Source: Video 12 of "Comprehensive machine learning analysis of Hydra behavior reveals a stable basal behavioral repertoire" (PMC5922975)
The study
The authors film Hydra (AEP strain of Hydra vulgaris), extract motion and shape features from 5 s windows of video, and sort the windows into behavior types, either with classifiers trained on human labels or with an unsupervised two-dimensional map (t-SNE) cut into regions.

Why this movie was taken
It belongs to the unsupervised part. A Hydra polyp was imaged for 3 days and nights in a 12 h light/12 h dark cycle, in a coverslip-covered chamber 100 µm thick that keeps it in view and its movement nearly two-dimensional. The movie is a montage of 42 clips (7 columns by 6 rows), example windows that the method placed in one region of the map, all played together. Images are greyscale, with the animal bright on a dark background; no fluorescent marker is described. The printed clock runs from 0.0 to 4.8 s over 25 frames (0.2 s apart). No scale bar is visible. The paper does not say what the black areas in the panels are.

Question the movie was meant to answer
What, if anything, do the body column and tentacles do in each clip, and do clips grouped in this region show the same behavior?

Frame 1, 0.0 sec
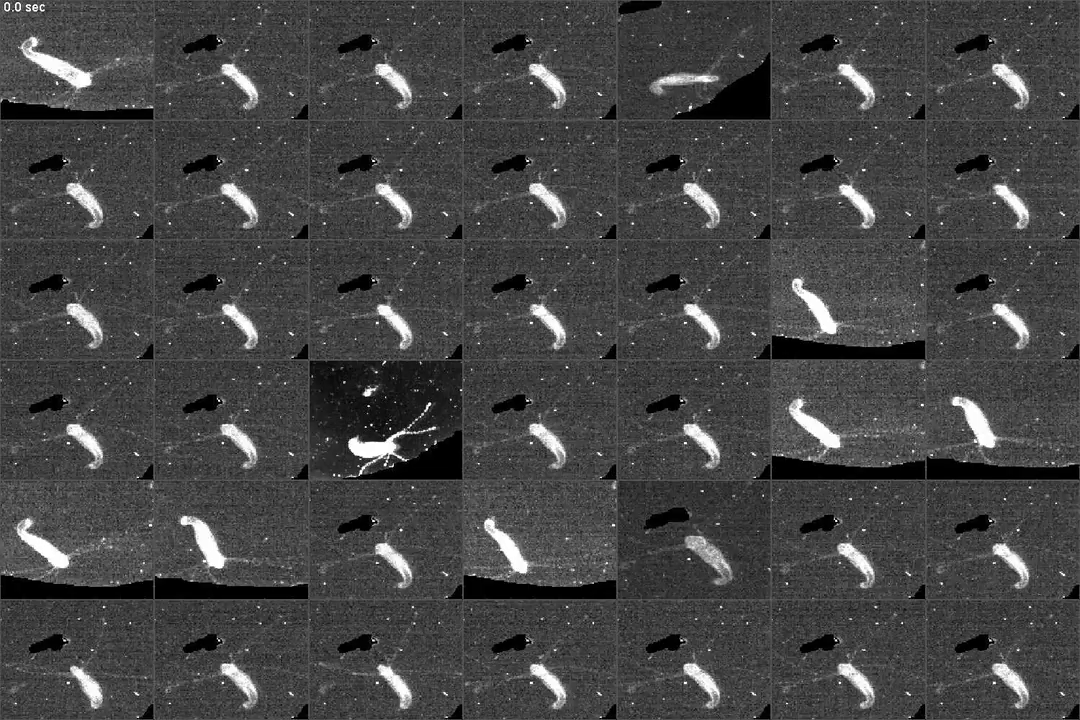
Hydra is a tube of two epithelial layers, with a sticky foot at one end and a mouth cone ringed by tentacles at the other. The epithelial cells are also its muscles: ectodermal fibres run lengthwise and shorten the body, while endodermal fibres run around it and, by squeezing the fluid-filled gut, help lengthen it. From other work, a diffuse nerve net drives these sheets, with separate circuits for contraction bursts, elongation and other behaviors. A polyp left alone alternates between quiet periods, elongation, bending, tentacle swaying and contraction. The test here is whether windows grouped by motion and shape, without human labels, share one such behavior.

At the start, nearly every polyp holds a moderately extended, gently curved column, neither balled up nor stretched to a thread. Thin, faint tentacles trail far from the head, so their longitudinal muscle is probably relaxed. The opposite, hooked end is presumably the foot. Most clips repeat almost the same pose and place, suggesting that one animal stayed put across many windows. Several others show a differently oriented column, and one a stouter body with thick, beaded tentacles, the beads probably being batteries of stinging cells. Posture is thus largely shared, but a single frame cannot distinguish rest from slow movement.

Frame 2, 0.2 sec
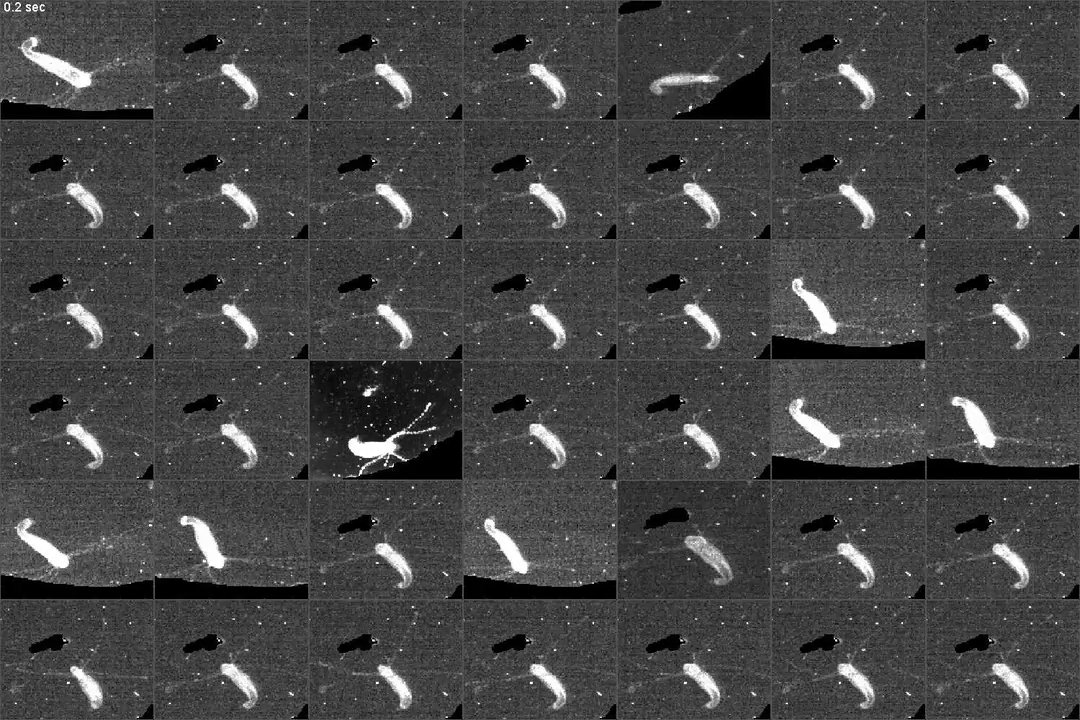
No polyp visibly moves in this first fifth of a second: in every clip the column keeps its length, width and bend, the foot end keeps its hook, and the beaded tentacles of the stouter animal hold their spread. The faint tentacles of the others differ only by about the level of image noise, so their apparent flicker is not evidence of swaying.

The stillness argues against any of these animals being caught in a fast shortening, when synchronous firing in the ectodermal muscle would pull the head toward the foot. It does not yet separate true rest from elongation or bending, which in Hydra are usually slow enough to be invisible over 0.2 s. If the columns are resting, the two muscle layers are probably holding a steady balance against the fluid-filled gut, but muscle activity itself is not visible here.

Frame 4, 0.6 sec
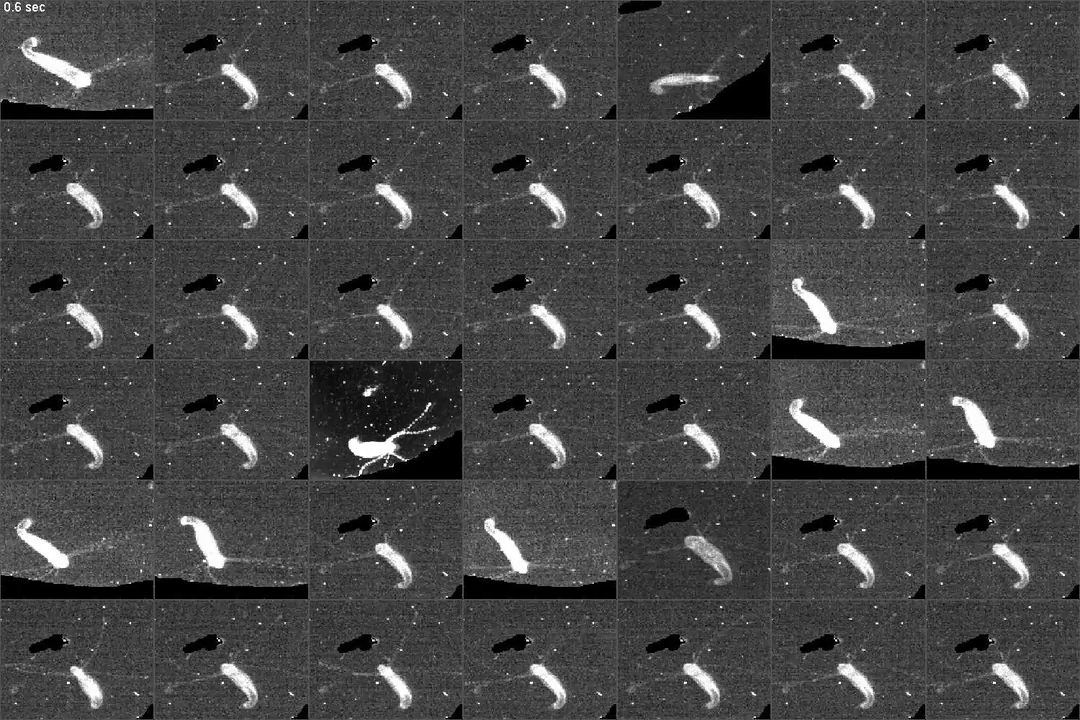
The polyps remain still to 0.6 s: column length, width and bend are unchanged in every clip, and the hooked end stays curled in the same place. The stouter animal's beaded tentacles also keep their angles and spacing as far as can be seen. Where the long, faint tentacles of the others can be followed, they keep the same course, with differences no larger than the noise.

Four postures thus share the same lack of body movement: the common pose, the oppositely oriented column, the stouter animal, and a slender, dimmer one. This begins to suggest that the grouping reflects quiescence as well as a common shape. In Hydra generally, a contraction burst shortens the column in steps, each following a nerve-net pulse, with pauses of seconds between them. No such step appears here, but 0.6 s could fall within a pause, and slow elongation could still escape notice. The steady curvature probably reflects balanced, low muscle tone rather than active bending.

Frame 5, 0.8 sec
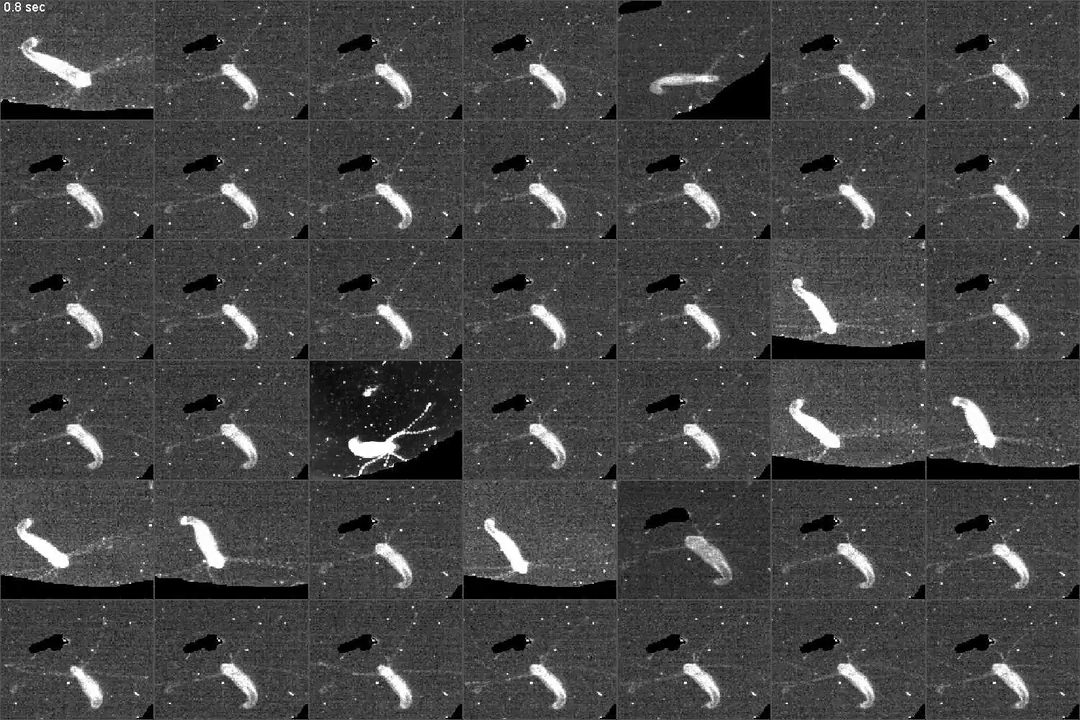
The columns stay quiescent through 0.8 s, but one tentacle of the stouter animal has probably begun to move. The tentacle that runs back alongside its column toward the foot has shifted toward the body by about 1% of a body length since the start, while its foot, head and the fixed specks around it have not moved. This is barely more than can be resolved.

Tentacles have their own muscle fibres, and in Hydra generally they can sway or twitch while the column is still. A slight local bend near the tentacle's base would explain the shift, though gentle water flow could also push it. In the other clips, the faint tentacles that can be traced leave the broad end of the column and hold the same course, which supports reading that end as the head and the hooked end as the foot. Long, relaxed tentacles held out in this way would still leave a resting polyp able to catch passing prey. Slow elongation of a column remains possible.

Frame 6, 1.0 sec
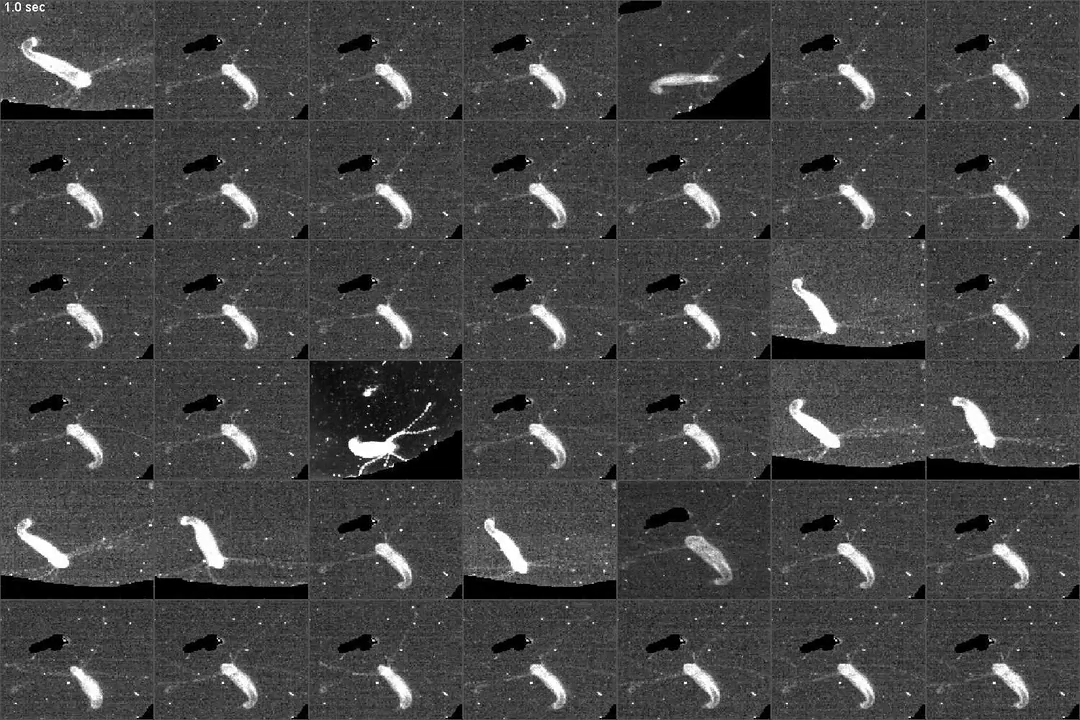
The columns show no movement between 0.8 and 1.0 s, each keeping its length, width and bend, while the stouter animal's rear-pointing tentacle continues its slow drift toward the body, now nearly 2% of a body length from where it began. One second without a visible step makes an ongoing fast contraction unlikely, but still fits a pause between contraction pulses or a very slow elongation.

Comparing clips says more than comparing these two moments. Among the windows that repeat the same pose, the column is slightly stouter in some and slimmer in others, and in one it is shorter with little of the foot hook showing. If these are one animal, as seems likely, it probably adjusts its muscle tone or gut volume slowly between windows while staying in place. Toward the foot of several columns, two bright edges flank a darker midline, probably the body walls around the gut cavity. That internal outline is steady too, so no squeezing of the gut is visible.

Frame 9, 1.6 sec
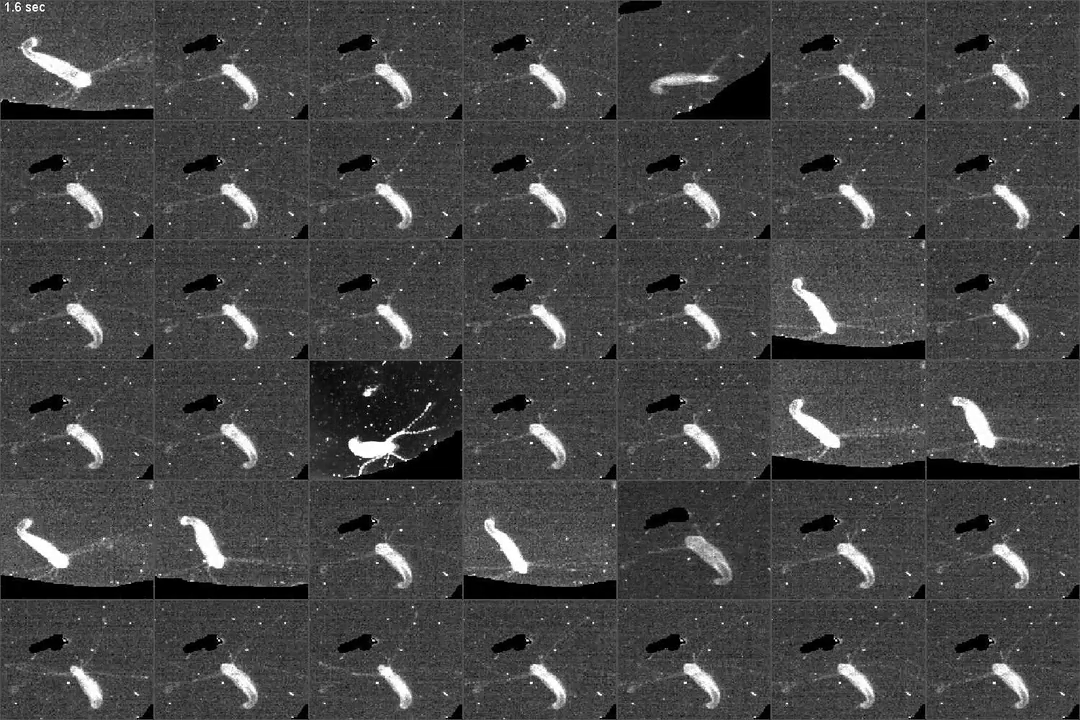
The columns remain quiescent through 1.6 s, with no change in length, width or bend, while the stouter animal's rear-pointing tentacle has now swung about 2-3% of a body length toward its column. Its other thick tentacles have hardly moved. A third of the window has passed without a contraction step, so the body muscle layers are probably holding steady low tone, though a longer pause between pulses or very slow elongation is still possible.

The clips with the oppositely oriented column add support for reading the hooked end as the foot. Across them, the hook lies in nearly the same spot relative to the fixed specks, while the column points at different angles, over a range of about 30 degrees. That fits one polyp anchored by its sticky basal disc and swinging about it between windows. The one that seems to reach farthest is mostly shown at a larger scale, because its specks are also spaced about 10% wider. The grouping therefore tolerates differences in orientation, while a still column is shared by every clip so far.

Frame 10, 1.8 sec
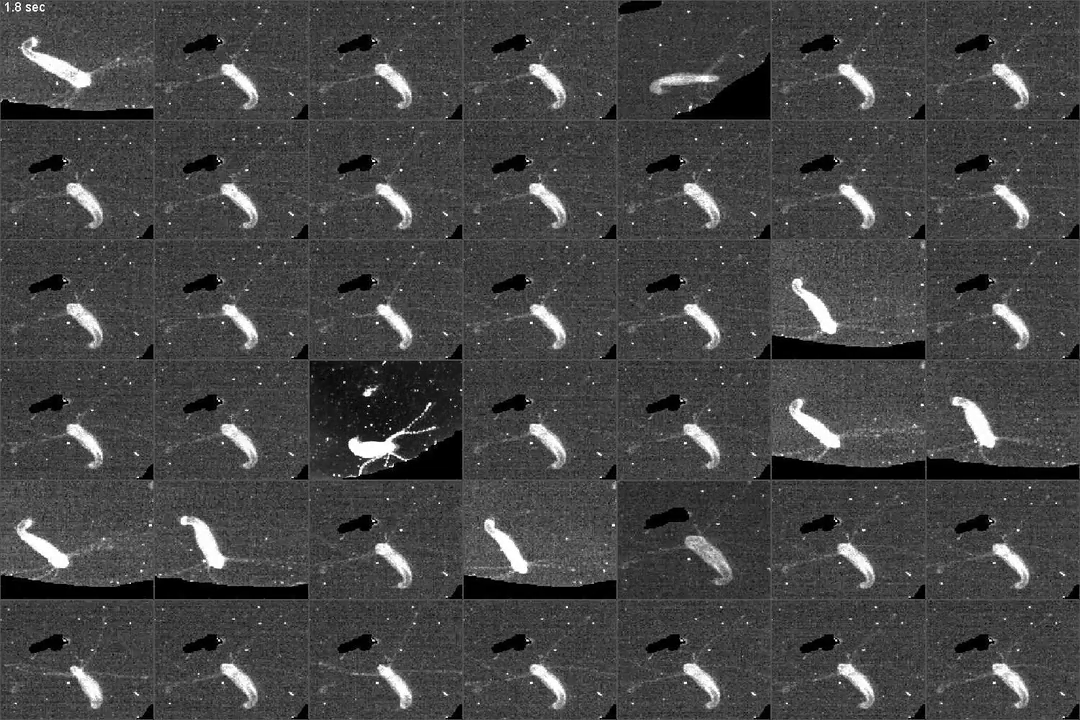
Every column stays at rest through 1.8 s, keeping its length, width and bend, so neither body muscle layer is producing visible movement. The stouter animal is the exception in its tentacles: the rear-pointing one is still creeping toward the column, about 3% of a body length so far, and the two that point forward are just beginning to shift.

In many of the matching clips, one long tentacle runs from the head along almost the same line toward a faint rounded patch. In Hydra generally, tentacles wander even when the column is still, so the repeated course suggests that these windows come from one long quiet spell or from closely spaced ones. Alternatively, the tentacle tip may be stuck to the chamber, or the patch may be unrelated debris; the faint signal cannot decide.

The slender, dimmer polyp lies nearly parallel to the stouter one but is hooked the other way at the foot and looks much thinner. Its column is just as still, which strengthens the case that the group shares a quiescent body rather than one exact pose.

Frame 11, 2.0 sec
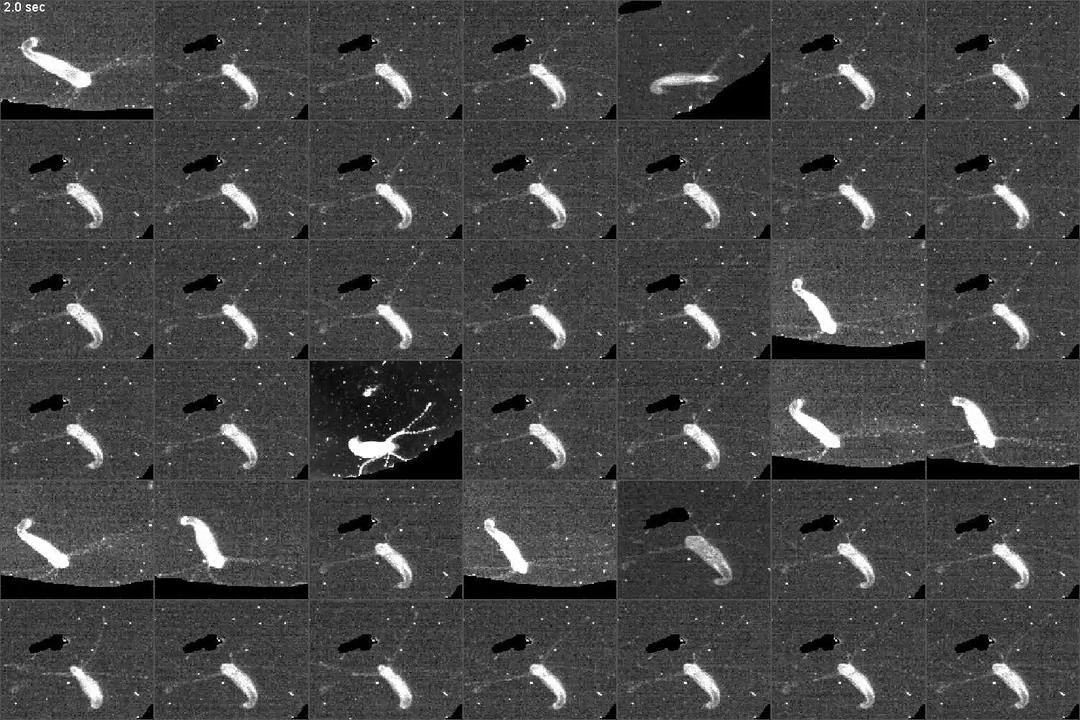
The columns remain quiescent to 2.0 s: none shortens, lengthens or bends, and most traceable tentacles keep their courses. In the stouter animal the rear-pointing tentacle has moved about 3% of a body length toward the column, and the forward pair has started to swing away from the dark area beside it, by about 1%. Foot and body stay fixed, so the movement belongs to the tentacles. With two-fifths of the window passed, no contraction step has appeared, although a pause between pulses or very slow elongation is still not excluded.

The oppositely oriented clips show that body stillness is compatible with different bends near the foot. The narrow, dimmer end, probably the stalk (peduncle) just above the basal disc, curls into a small loop in one clip, a crook in another and a sideways bend in a third, yet each shape holds steady. If this is one anchored animal, it probably bends its stalk between windows as the column swings about the foot, then holds the new pose with little visible muscle activity. The group thus tolerates differences in stalk bending as well as in the angle of the column.

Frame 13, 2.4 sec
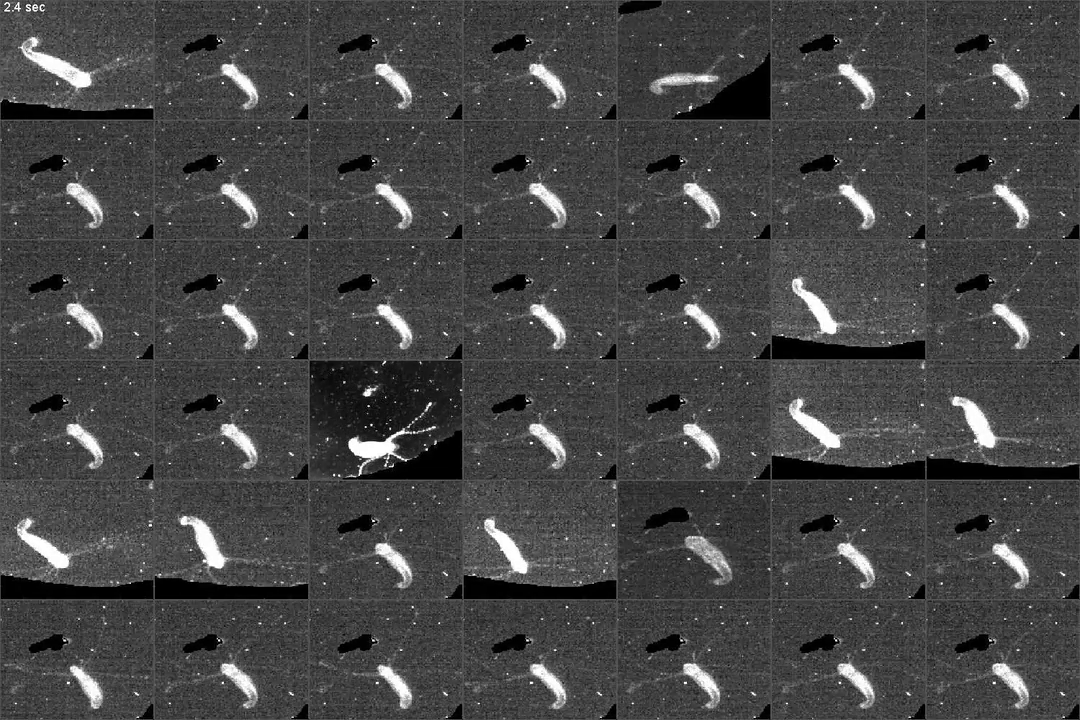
The columns stay quiescent to 2.4 s, now half of the window: none shortens, lengthens or bends, and the stalk loops and crooks stay as they were. The stouter animal's rear-pointing tentacle has swung about 4% of a body length and is slowing, while its forward pair drifts by 1-2%. Because the two sides move at different times over a still body, separate, gentle bending of tentacles is more likely than a shift of the whole animal. In one oppositely oriented clip, a curved tentacle beside the head looks clearer than before, but it follows the same faint course, so this is noise and not a tentacle extending. Nerve-net firing too weak to move the body would not show.

One dim polyp shares the common orientation and foot hook but looks longer and broader, with the gut cavity showing between its walls. The specks around it are also spaced about 6-18% wider than in the matching clips, so the clip is at a larger scale, which accounts for the extra length. The remaining extra breadth could mean a fuller gut, or only a softer outline in a dimmer clip.

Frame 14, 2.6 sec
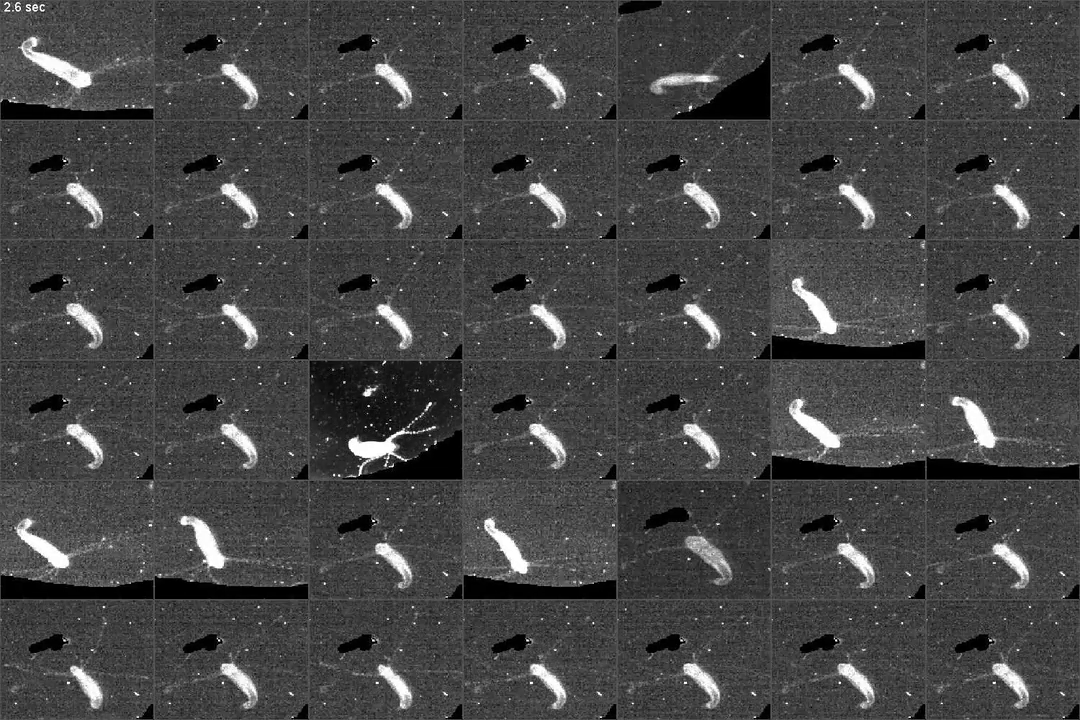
The columns remain at rest to 2.6 s: each keeps its length, width and bend, and the foot hooks hold. The stouter animal's rear-pointing tentacle has almost stopped, while its forward pair has now swung about 1-2% of a body length.

The tentacles also help rule out other active behaviors. In Hydra generally, feeding makes the tentacles writhe and curl toward an opening mouth, while somersaulting bends the column until the tentacles grip the surface and the foot lets go. Neither is visible here, and the stouter animal's slow swing is closer to tentacle swaying. In the oppositely oriented clips, tentacles extend from the head to both sides, some well beyond a body length, and are nearly still. Their longitudinal muscle is probably relaxed, leaving a wide net for passing prey at little muscular cost. In those clips the column is too bright to show the gut cavity, so rest there is judged from outline alone and small internal movements could be missed.

